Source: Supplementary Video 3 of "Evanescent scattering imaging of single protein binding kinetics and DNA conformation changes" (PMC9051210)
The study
The authors image single unlabelled proteins on plain cover glass. Laser light totally internally reflected at the glass-water interface creates an evanescent field; light scattered by a protein interferes with light scattered by the natural roughness of the glass, and is collected from above.

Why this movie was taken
To follow one IgM molecule (purified protein, no cells) on glass coated with anti-IgM antibody. There is no fluorescent marker: grey level is scattered-light intensity. A single protein appears as a blurred, diffraction-limited spot about 1 µm wide, not as its true shape. Because the evanescent field decays exponentially away from the glass, the spot's intensity also depends on the molecule's height above the surface. Stated settings for this experiment: 450 nm light, 60 kW cm-2, 5 ms exposure. Single panel; the printed clock runs from 0.000 to 17.460 s; scale bar 1 µm. Background subtraction or averaging used for this file is not stated.

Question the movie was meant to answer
How does the scattering signal of a single IgM molecule on the antibody-coated surface behave over time?

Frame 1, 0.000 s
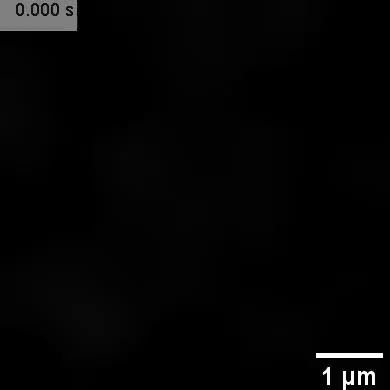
The system is a binding pair at a glass-water interface: anti-IgM antibodies fixed to the cover glass, and purified IgM free in the solution above. IgM is usually a pentamer of about 950 kDa with a J chain, roughly 30-40 nm across, so it scatters strongly for a single protein. Its five units repeat the same epitopes, so one molecule could be held by one surface antibody or by several, depending on their spacing. Capture normally begins when diffusion brings IgM within reach of an antibody; non-covalent contacts then hold it until they break. A singly tethered molecule should be freer to rock and change height than one held at several points, and the evanescent field would turn such height changes into intensity changes. The experiment therefore probes arrival, residence and movement on the tether.

At 0.000 s no IgM is detectably held here: the field is almost uniformly dark, with only very faint, broad patches and no distinct diffraction-limited spot, including in the enlarged central area. The patches are probably residual glass or antibody-layer scattering. Free IgM may still be nearby, because a molecule diffusing quickly or lying beyond the field's reach would leave little signal. An already bound, static molecule could also be hidden if background was subtracted.

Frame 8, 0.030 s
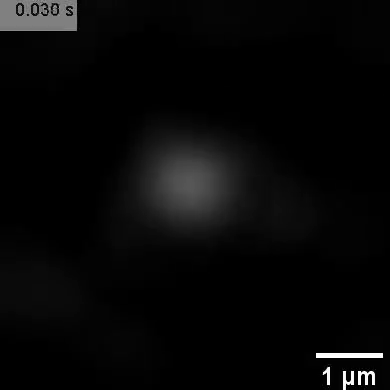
An IgM molecule has probably just been caught by the antibody-coated glass: within 30 ms, a single compact spot about 1 µm wide appears where there was no distinct signal. Its width is the optical blur, so one roughly 30-40 nm protein fits, although shape alone cannot prove identity or number.

Diffusion argues that something is holding it. Free IgM should move at roughly 15-20 µm² per second, crossing an evanescent layer about 100 nm deep in under a millisecond and wandering about half a micrometre sideways during a 5 ms exposure. Such a molecule should leave a faint smear, whereas this spot is compact.

The likeliest hold is an anti-IgM contact, perhaps through just one of IgM's repeated units at first. Nonspecific sticking to the glass, or an already tethered molecule dipping closer to it, could look the same. The spot is only moderately bright, but without a reference this does not give its height. Whether it persists in place will test the binding.

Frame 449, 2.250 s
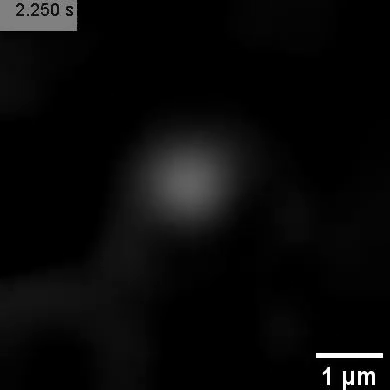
The IgM molecule stays held at one site for the next 2.2 s, which supports the capture inferred earlier. Its spot keeps the same centre to within a few tens of nanometres, whereas a free molecule would typically wander about 10 µm in that time. The hold therefore outlasts a chance collision. Nonspecific sticking is not excluded, but it looks less likely: in the study's own 5 s control, IgM meeting glass coated with anti-IgA left no bright spot at one site for longer than about 0.3 s.

The signal rises by about a tenth in the first 30 ms after landing, then varies by only about 3%. The molecule may have settled closer to the glass almost at once, perhaps by gaining a second antibody contact, but a landing partway through the first exposures would give the same small rise.

The steadiness does not mean IgM is rigid. A short antibody tether should let it rock in microseconds to milliseconds, so much of that motion would average out within a 5 ms exposure. The frames show a stable mean height, not how many contacts hold it. Faint patches shift around it, but no second molecule is clearly captured.

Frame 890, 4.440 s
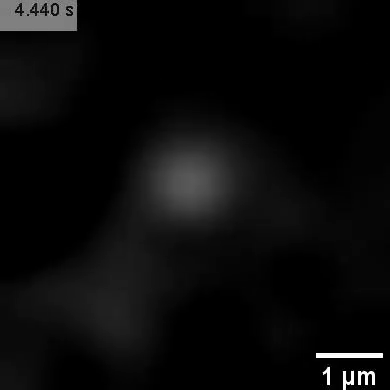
The IgM molecule remains held at the same site, so its residence now exceeds 4.4 s. Its spot shows no lateral step and no disappearance in any 30 ms frame, which argues against hopping between antibodies or a visible release. Elsewhere, antibody-antigen bonds commonly last minutes to hours, so even a single anti-IgM contact could explain this hold; several contacts are not required.

The signal varies by only about 3% until it drops by about a tenth in the last 30 ms. One moment is not evidence of loosening. If height caused it, with a field about 100 nm deep, a 10% change would need only about 10 nm, within reach of a large, flexible IgM on an antibody tether. Background interference could do the same: the diffuse scattering beside the molecule also strengthens modestly over these seconds.

At 3.54 s a broad patch of scattering appears just over 1 µm away for a single 30 ms frame, while IgM hardly changes. A protein may have swept through the evanescent layer without being caught, though an interference fluctuation is possible.

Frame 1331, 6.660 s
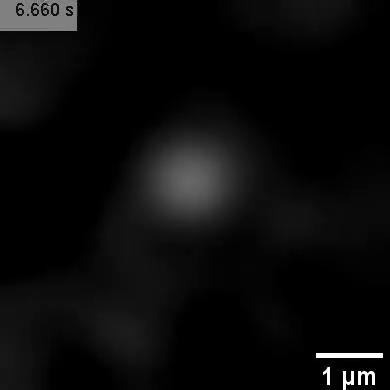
The same IgM molecule stays captured, taking its residence past 6.6 s, while other scatterers touch down near it and fail to stay. The dimming at 4.44 s deepens slightly by 4.50 s and is over by 4.59 s, so it was a passing fluctuation and not a loosening bond.

At 4.62 s a second compact spot, at least as bright as the held IgM, appears about 2 µm away and is gone in the next frame. At 4.65 s a weaker spot sits about 1.5 µm from the IgM on another side, and at 4.68 s extra scattering lies just beyond its opposite flank. This could be one IgM-sized protein bouncing along the surface: jumps of 2-3 µm in 30 ms are somewhat long for free IgM but possible. Several proteins, or a wider interference disturbance, could also produce it. If protein, these visits show that reaching antibody-coated glass is not enough; most encounters may end before a bond forms.

The held IgM brightens by up to about a tenth during the visit, probably from the overlapping scattering, and then stays level within about 3%. Neither its site nor its mean level changes, so the visitor neither displaced it nor joined it.

Scattering needs no dye that can bleach, so this residence is not cut short by fading of a label.

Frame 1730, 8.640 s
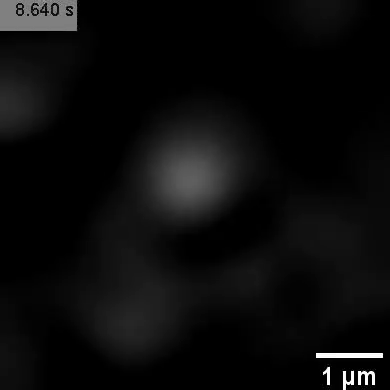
The IgM molecule remains held, extending its residence past 8.6 s, but its signal falls by about 15% between 7.3 and 8.3 s, from a level that had been steady since landing. Its peak stays at the same site. By 8.6 s it has regained only a small part, so this is slower and longer than the earlier dip. The molecule could be riding about 10-15 nm higher, perhaps after losing one of several contacts, but local interference could account for much of it.

Interference is a serious rival because a weaker, roughly spot-sized signal appears about 1.2-1.5 µm away within 30 ms at 8.01 s, and IgM dims by nearly a tenth in the same frame. The neighbour then stays at one place for about 0.6 s. That is far longer than free diffusion allows, so a second protein may be held there weakly; an abrupt change in the scattering of the glass or antibody layer could look the same.

At 8.64 s the neighbour is almost gone for one frame, leaving a dark zone beside the IgM, and IgM brightens by about a tenth. The two signals therefore affect each other although they are more than 1 µm apart, which overlapping scattered waves can explain better than either molecule moving.

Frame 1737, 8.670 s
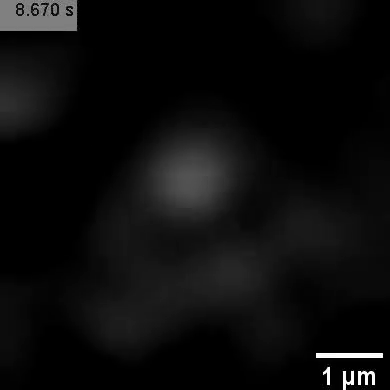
The IgM molecule stays held at the same site over these 30 ms. Its peak does not shift, although free IgM would typically wander more than 1 µm in that time. Its signal falls by about a tenth, back to slightly below its level before 8.64 s, so this is not a step toward release.

The dark zone beside the molecule fills because the neighbouring signal returns to the place it had occupied since 8.01 s. An object that vanishes for one frame and reappears at one place is probably not a fresh arrival from solution; a weakly attached protein that briefly lifted away, or a scatterer switching at the surface, fits better.

IgM dims as the neighbour returns, just as it brightened when the neighbour was missing. That opposite movement strengthens the view that interference between the two, and not a lean of IgM on its tether, causes these small changes.

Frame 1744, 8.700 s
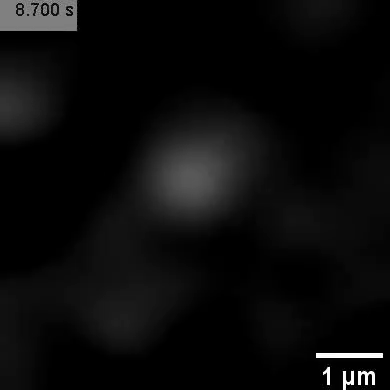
The IgM molecule is still held at the same site after another 30 ms, and its signal recovers by about 6%. The neighbouring signal disappears in the same frame, so the recovery again runs opposite to the neighbour, as interference between them would predict.

If the neighbour was a protein, its hold lasted about 0.7 s with one brief absence and then failed, while this IgM has stayed for 8.7 s. A weak or misplaced contact with the antibody layer would give that contrast, but the frames cannot separate it from a surface scatterer switching off.

The IgM spot's outer flank now spreads to one side while its peak stays put. A lean on an antibody tether moves IgM by only tens of nanometres, too little to extend the spot by a few hundred, so changing background interference is the likelier cause.

About 3 µm away, a weaker spot cut off by the field's edge is also present. It had strengthened by about half near 8.3 s and has held that level since, so something stationary scatters there, either another held protein or uncorrected background.

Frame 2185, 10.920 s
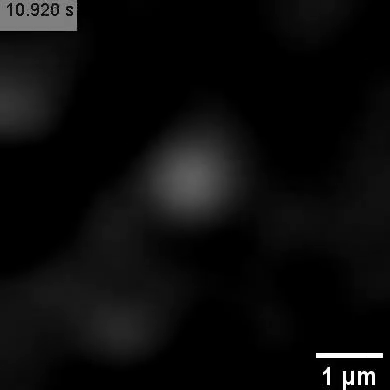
The IgM molecule stays captured, and its residence now reaches about 10.9 s. Its peak keeps the same site and its signal stays nearly level, about a tenth below the level of the first 7 s. The fall near 8 s has therefore become a lasting lower level, although the neighbouring scatterer that seemed to affect it has gone. IgM may be held slightly higher on average, by about 10 nm, or the local interference may have changed permanently. If release were a simple random process, a bond breaking faster than about 0.3 per second would have only a 5% chance of lasting this long. That limit describes the whole attachment: one contact could break while another holds, or reform within milliseconds, without any visible loss.

The one-sided spread of its flank shrinks while the peak stays put, which supports changing background as the cause.

The weaker spot at the field's edge persists throughout these 2.2 s. That is too long for freely diffusing protein, so something is fixed there, either a second surface-held protein or uncorrected glass scattering. Another faint patch, about 2.5 µm from the IgM, also stays in place, so part of the surrounding signal is stationary rather than passing protein.

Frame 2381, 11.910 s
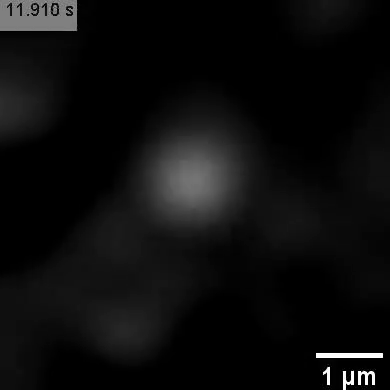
The IgM molecule is still held at the same site, but its signal suddenly rises more than in the earlier wavering. It stays within about 3% until 11.85 s, slips slightly, then brightens by about a third within 30 ms, to roughly a quarter above its recent level, with only a small displacement of its apparent peak. The weaker spot at the field's edge does not brighten with it, so a general rise in laser power is unlikely.

The molecule may have rocked or been drawn toward the glass. With a field about 100 nm deep, this rise would need roughly 20-30 nm, close to IgM's own width and so near the limit for a short tether. Gaining a second antibody contact could pull it down and hold it there, whereas a thermal lean should soon reverse. Another protein landing within the same blurred spot, or local interference, could also add signal; scattering about 1 µm away begins to rise slightly in the same frame. Only one moment shows the change, so whether it lasts will help separate a new holding state from a passing fluctuation.

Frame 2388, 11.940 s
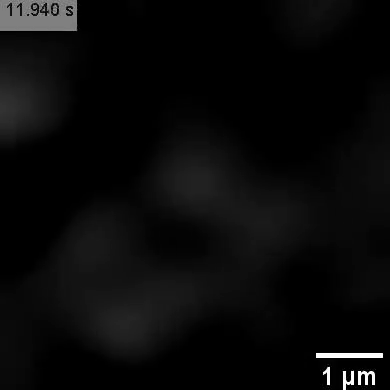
The IgM molecule has probably let go of the antibody-coated glass after about 11.9 s: within 30 ms its signal falls by about 70%, or about two-thirds below its steady level, far more than any earlier wavering, leaving only a faint patch at the same site. The weaker spot at the field's edge does not dim, so the laser did not simply drop, and unlabelled scattering cannot bleach.

A lean on the tether explains this poorly. With a field about 100 nm deep, such a loss would need a rise of about 100 nm, several times IgM's width. Once its last contact breaks, free IgM should leave the evanescent layer in about a millisecond, fitting a loss without visible sideways movement. The faint remainder is only modestly stronger than nearby background; it could be background, frame averaging across the departure, or a remaining fragment.

In the same step, scattering about 1 µm from the site strengthens. Some disturbance of the local interference or the surface therefore accompanies the loss, and may contribute to it, but it is much smaller than the IgM signal.

The rise at 11.91 s did not last, which weakens the idea of a stabilising second contact. A return of the spot here would suggest rebinding or a temporary excursion.

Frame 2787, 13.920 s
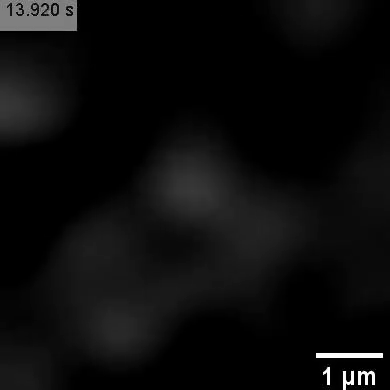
The antibody-coated site no longer holds IgM steadily, but something keeps returning to it. Over 2 s a compact spot flashes up repeatedly and fades again: three or four returns of one or two 30 ms frames by 12.54 s, then near-absence from 12.72 to 12.87 s, then a return at 13.11 s that almost equals the first hold's level and is gone within 60 ms. Further returns follow at 13.23 and around 13.44-13.47 s, and from 13.77 s a dimmer spot lasts through 13.92 s. The edge spot stays nearly level throughout, so laser drift is a poor explanation.

This makes my reading of a final release at 11.94 s less certain. A freed IgM would typically wander about 10 µm in 2 s, so its own repeated return to this site is unlikely. IgM may still hang on a long or loosened attachment, making brief surface contacts, or other IgM may be touching a favourable antibody patch here. In the study's control, IgM on anti-IgA glass also left only brief spots, so visits this short need not be antibody bonds. Fluctuating glass interference could produce the weakest flickers. A stable leftover fragment fits poorly, because the site nearly empties. Only persistence would show renewed capture.

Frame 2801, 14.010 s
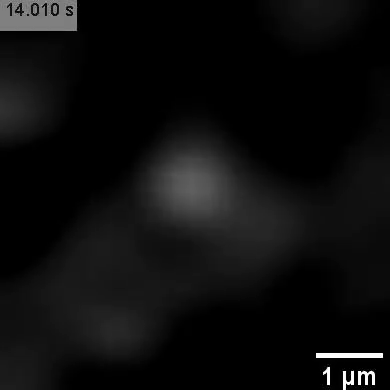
The site regains strong scattering abruptly, so an IgM is probably back in close contact with the antibody-coated glass here. The compact spot brightens about 2.5-fold within 30 ms, to roughly 40% above the first hold's level, then loses about 30% over the next 60 ms, ending close to that level. The added signal is centred within about 50 nm of where IgM first landed. The edge spot does not brighten, which argues against a laser surge.

This return weakens my reading of final release at 11.94 s. The same IgM may have stayed attached by one loosened contact or a flexible link and has now swung back down, perhaps regaining an antibody contact. Alternatively, another IgM has been caught by the same antibody patch; the roughly 1 µm blur cannot resolve two neighbours. The step is about the size of the first landing, so either reading fits, and haze underneath may supply part of the excess.

The partial fading suggests IgM has not yet settled into a steady hold, although interference or noise could contribute. My 100 nm height estimate was only rough, because height also changes the interference phase, so a smaller excursion could produce a large loss.

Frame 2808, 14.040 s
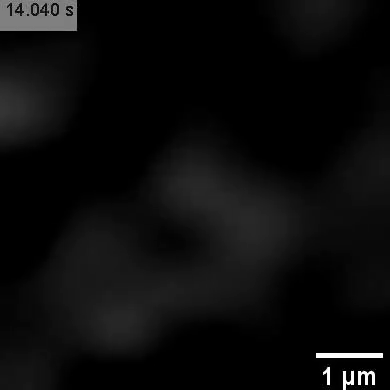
The IgM loses its close contact with the antibody-coated glass again: within 30 ms the compact spot drops by more than half, leaving haze at the site no stronger than the diffuse scattering beside it. The edge spot holds its level, so the laser did not dim.

The strong return lasted only about 0.1 s, against nearly 12 s for the first hold, so my suggestion that IgM had regained an antibody contact now looks weaker, at least for a lasting one. A bond stable for many seconds would rarely break so soon. A fleeting or badly oriented contact fits better, made either by a second IgM or by the original one swinging on a loosened attachment. Repeated loss and return at one site favours the loosened attachment somewhat, but a local antibody patch catching passing IgM could do the same. This loss does not prove release, because the last one was followed by a return.

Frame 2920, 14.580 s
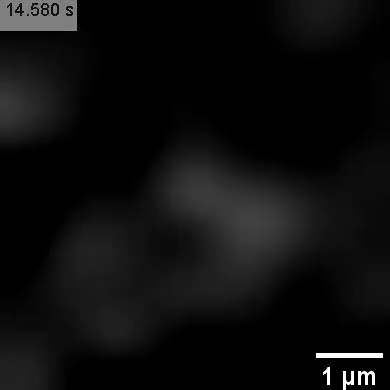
The IgM site switches between close contact and loss instead of settling. A compact spot is back from 14.10 to 14.16 s, drops by about three-quarters within 30 ms, and stays away until 14.34 s. It returns over two frames to 14.40 s, is gone again at 14.43 s, is back at 14.46 s, and then weakens. The added signal keeps its place to within roughly 70 nm, and the long-standing edge spot does not fall when the site empties, so laser drift is a poor explanation.

Repeated return to one place favours IgM on a loosened attachment, since chance visitors should land more widely, though a local antibody patch could still catch several. A freely swinging tether should relax within milliseconds, so swinging alone would mostly average out. Absences and returns lasting 30 to 150 ms more likely reflect weak contacts with the surface forming and breaking, if the remaining link is long enough to let IgM leave the bright layer.

At 14.31-14.34 s, with the site empty, extra scattering flashes for about 60 ms at the field's edge beside the existing spot, probably another protein touching down briefly. At 14.58 s scattering about 1 µm from the site also jumps for one frame, on top of a slow rise through this period. That is too far for a tethered molecule to swing, and a passing protein or interference could cause it.

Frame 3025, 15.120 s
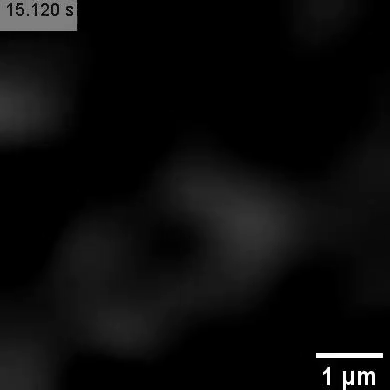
The IgM site still does not regain a steady hold, and its fluctuations are weaker than before. Its scattering slides down to 14.79 s, jumps to roughly double within 30 ms, stays up for about 0.15 s, and then loses nearly half in another 30 ms at 14.97 s, with one smaller flicker before it ends as faint haze at 15.12 s. The sharp start and end fit IgM on a loosened attachment making one more brief surface contact better than a slow drift of background. However, the level is well below the first hold and the peak barely exceeds the neighbouring scattering, so the identification is less secure than for the strong return near 14.0 s.

The scattering about 1 µm away persists for the whole 0.54 s. Free IgM would typically wander several micrometres in that time, so my idea that this was a brief touchdown covers at most the extra flash at 14.58 s. A second protein could be held there, yet the signal is broad and joins a lasting arc of haze, so a slow change in glass interference or background correction is at least as likely. The edge spot changes little, so laser drift does not explain the fading at the IgM site.

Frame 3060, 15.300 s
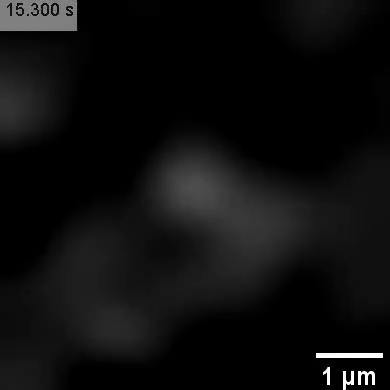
IgM has probably returned to close contact at its original site, this time in stages. The signal rises by about 70% in 30 ms at 15.15 s, slips back slightly, then climbs from 15.21 s to about 2.6 times its starting level at 15.27 s, close to the first hold's level, before dimming slightly by 15.30 s. The added signal is centred within about 50 nm of the first landing site.

A single diffusive arrival and capture should look like one jump, since IgM crosses the evanescent layer in about a millisecond. Frame averaging could stretch a jump, but the losses at 11.94 and 14.04 s took no more than 30 ms, so long averaging is unlikely. More probably, IgM on a loosened attachment makes brief surface contacts that become more frequent, or is drawn down in small steps.

The scattering about 1 µm away rises with the first flicker but not with the later build-up, and the edge spot dims slightly, so laser drift is not the cause. The weak fluctuations I described at 15.12 s were therefore a lull, not a lasting fade; whether this contact holds is still open.

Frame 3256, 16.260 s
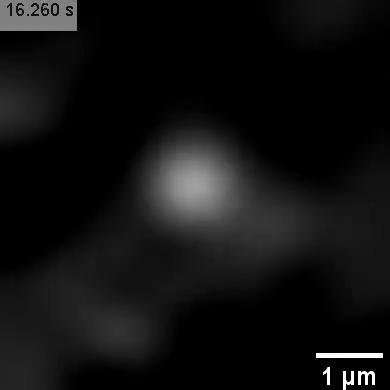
IgM now stays at its original site for almost another second without a steady height, and then its signal suddenly doubles. A compact spot is present in every 30 ms frame, never falling below about two-thirds of the first hold, yet it fluctuates by tens of per cent from frame to frame until 16.23 s. Between 16.23 and 16.26 s it doubles, ending at least 40% above the first hold even after allowing for the stronger haze. The edge spot does not follow, so laser drift is not the cause.

The fluctuation is probably a loosely attached IgM whose surface contacts break and re-form. Its repeated units would let one contact keep it local while others exchange, giving several heights rather than simple presence or absence.

The final jump may be something else. It is about as large as the original landing and centred within 50 nm of it, so a second IgM landing beside the first is a serious alternative. A single IgM could instead be pulled much closer to the glass, but it would have to sit some 30-50 nm lower than during its long hold, about its own width. A changed interference phase is also possible. Absences shorter than 30 ms would be missed, so continuous attachment is not proven.

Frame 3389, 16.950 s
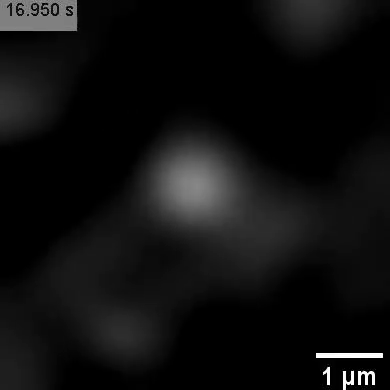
IgM stays in a strong but restless state for about 0.4 s, then loosens partly without leaving. From 16.26 to 16.68 s its signal remains well above the first hold but swings by up to about a fifth, compared with about 3% during that hold. It then switches in large steps: down through 16.71 s, up at 16.77 s, down 40% within 30 ms at 16.80 s, up by half at 16.86 s, and then lower through 16.95 s. The peak stays fixed, and the long-standing edge spot does not follow.

The strong level lasts longer than a single swing, so it may be a closer holding state, with one contact keeping IgM local while another breaks and re-forms. The steps of about 50-65 grey levels approach the size of the landing step, however, so a second IgM repeatedly touching down at the same patch would fit as well. The level between steps is still no lower than the first hold, which is what one IgM remaining in place would leave.

The scattering 1 µm away changes little during these steps, which weakens interference from it as their main cause. About 3 µm away, at another edge, a faint patch doubles within 30 ms at 16.77 s and stays. A second protein has probably been caught there, because an abrupt, lasting step is how capture should look; a background change is still possible.

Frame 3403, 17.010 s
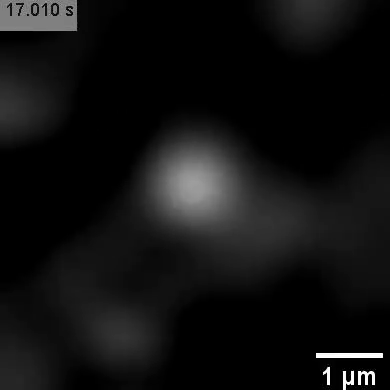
IgM stays in place and is probably drawn back toward its stronger state: its signal dips by about a tenth by 16.98 s, then climbs by roughly a third within 30 ms, with the peak fixed. The edge spot does not brighten, so a laser surge is not the cause. This brings the signal back to about the average of the strong period from 16.26 s.

Returning to a level seen before fits a broken contact re-forming while another keeps IgM local. A second IgM touching down again beside the first would do the same, because the strong level is itself higher than one IgM gave during the first hold. With a field about 100 nm deep, the climb would need some 25-30 nm, close to IgM's own width; subtracted background could exaggerate that. The small dip is within the present flicker, and one moment cannot show that the contact lasts.

The scattering 1 µm away hardly changes, which again argues against it driving IgM's levels.

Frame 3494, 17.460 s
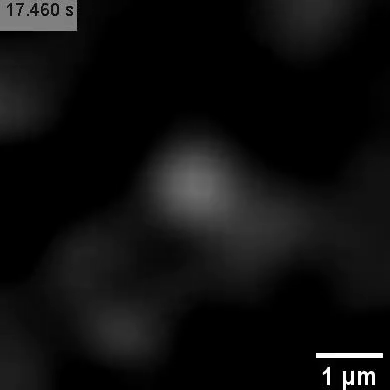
IgM does not settle into a steady hold: it keeps switching between stronger and weaker contact, still without leaving. The rise of 17.01 s is lost within 30 ms. The signal then jumps by about half at 17.10 s, declines to 17.28 s, and flares at 17.37 s to the highest level of the movie, more than twice the first hold, for a single frame. By 17.46 s it has fallen to half that flare, near the first hold's level. The peak stays fixed, and the edge spots do not flare with it, so a laser surge explains little of this.

The brief loss and return fit contacts exchanging while another keeps IgM local, as I proposed at 17.01 s, but each strong spell is short and uneven, so these levels do not define two clean states or a rate. The flare adds about two-thirds of the landing signal at the same site. One IgM dipping closer to the glass would need an excursion about as large as itself, so a second IgM touching down for one frame is at least as likely; interference could also contribute.

A clear spot remains at 17.46 s, so these frames show no final release. Continuous identity with the IgM first caught at 0.030 s remains unproven, because the signal was repeatedly nearly lost between 11.94 and 15.12 s.

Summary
Anti-IgM antibodies fixed to glass capture IgM from solution, and the evanescent field turns capture and changes in height into scattered-light intensity. No IgM is detectably held at 0.000 s, but a compact spot appears by 0.030 s, when an IgM has probably been caught. It stays at one site for nearly 12 s, varying by about 3%, with one lasting fall of about a tenth near 8 s. Other scatterers touch down nearby without staying: bright spots for single frames at 4.62-4.68 s and a neighbour for about 0.7 s from 8.01 s. After a one-frame rise at 11.91 s, the held signal falls by about 70% by 11.94 s.

Many short returns follow at the same site, nearly full strength at 13.11 s and above it at 13.95 s, with near-absence between them. From 15.15 s the spot is present in every frame but fluctuates strongly. At 16.26 s it doubles within 30 ms, to well above the first hold, and it flares highest at 17.37 s. A clear spot remains at the end. Probably a loosened IgM repeatedly breaks and re-forms surface contacts, but later IgM molecules landing at the same patch fit the stronger levels at least as well.

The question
The movie answers this partly. The signal appears abruptly (0.000-0.030 s), stays nearly steady to 11.88 s, rises and collapses (11.91-11.94 s), then switches between near-absence and strong scattering, ending brighter and far less steady than it began. The long-standing edge spot does not follow the main changes, so laser drift is not the cause, and unlabelled scattering cannot bleach. In the study's control movie, bright spots from IgM on anti-IgA glass last about 0.3 s or less at one site, so the 12 s hold favours an antibody bond, while the short returns need not be bonds. The movie does not establish that height drives the levels, how many antibody contacts exist, or that one molecule is present throughout. Interference and undocumented background processing limit the answer, and one molecule gives no reliable rate.

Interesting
The hold changes from steady to fluctuating after 11.94 s. A contact may have been lost, the antibody may have loosened from the glass, or intense 450 nm light may have damaged the pair. Work on light-absorbing gold films warns of photothermal damage to proteins and suggests low-absorption glass to avoid it (PMC12376538), which makes heating less likely here but does not exclude photochemistry. Varying laser power and antibody density across many molecules, with control glass lacking anti-IgM, would separate these.

The added signal in the strongest later returns is centred within about 50 nm of the first landing. The apparent shift of the whole spot late in the movie is therefore probably pulled by neighbouring haze. Either one tethered IgM or one favourable antibody patch explains such repeat returns. The jump at 16.26 s is about as large as the first landing, as a second IgM would give. Two distinguishable IgM labels would decide between them.

Background scattering away from the IgM grows several-fold from start to end, and a new patch about 3 µm away appears in one 30 ms step at 16.77 s and stays. The step looks like another capture; the slow growth could be protein accumulation or a drifting reference image. Protein-free buffer, an IgM dilution series and washing would test this.

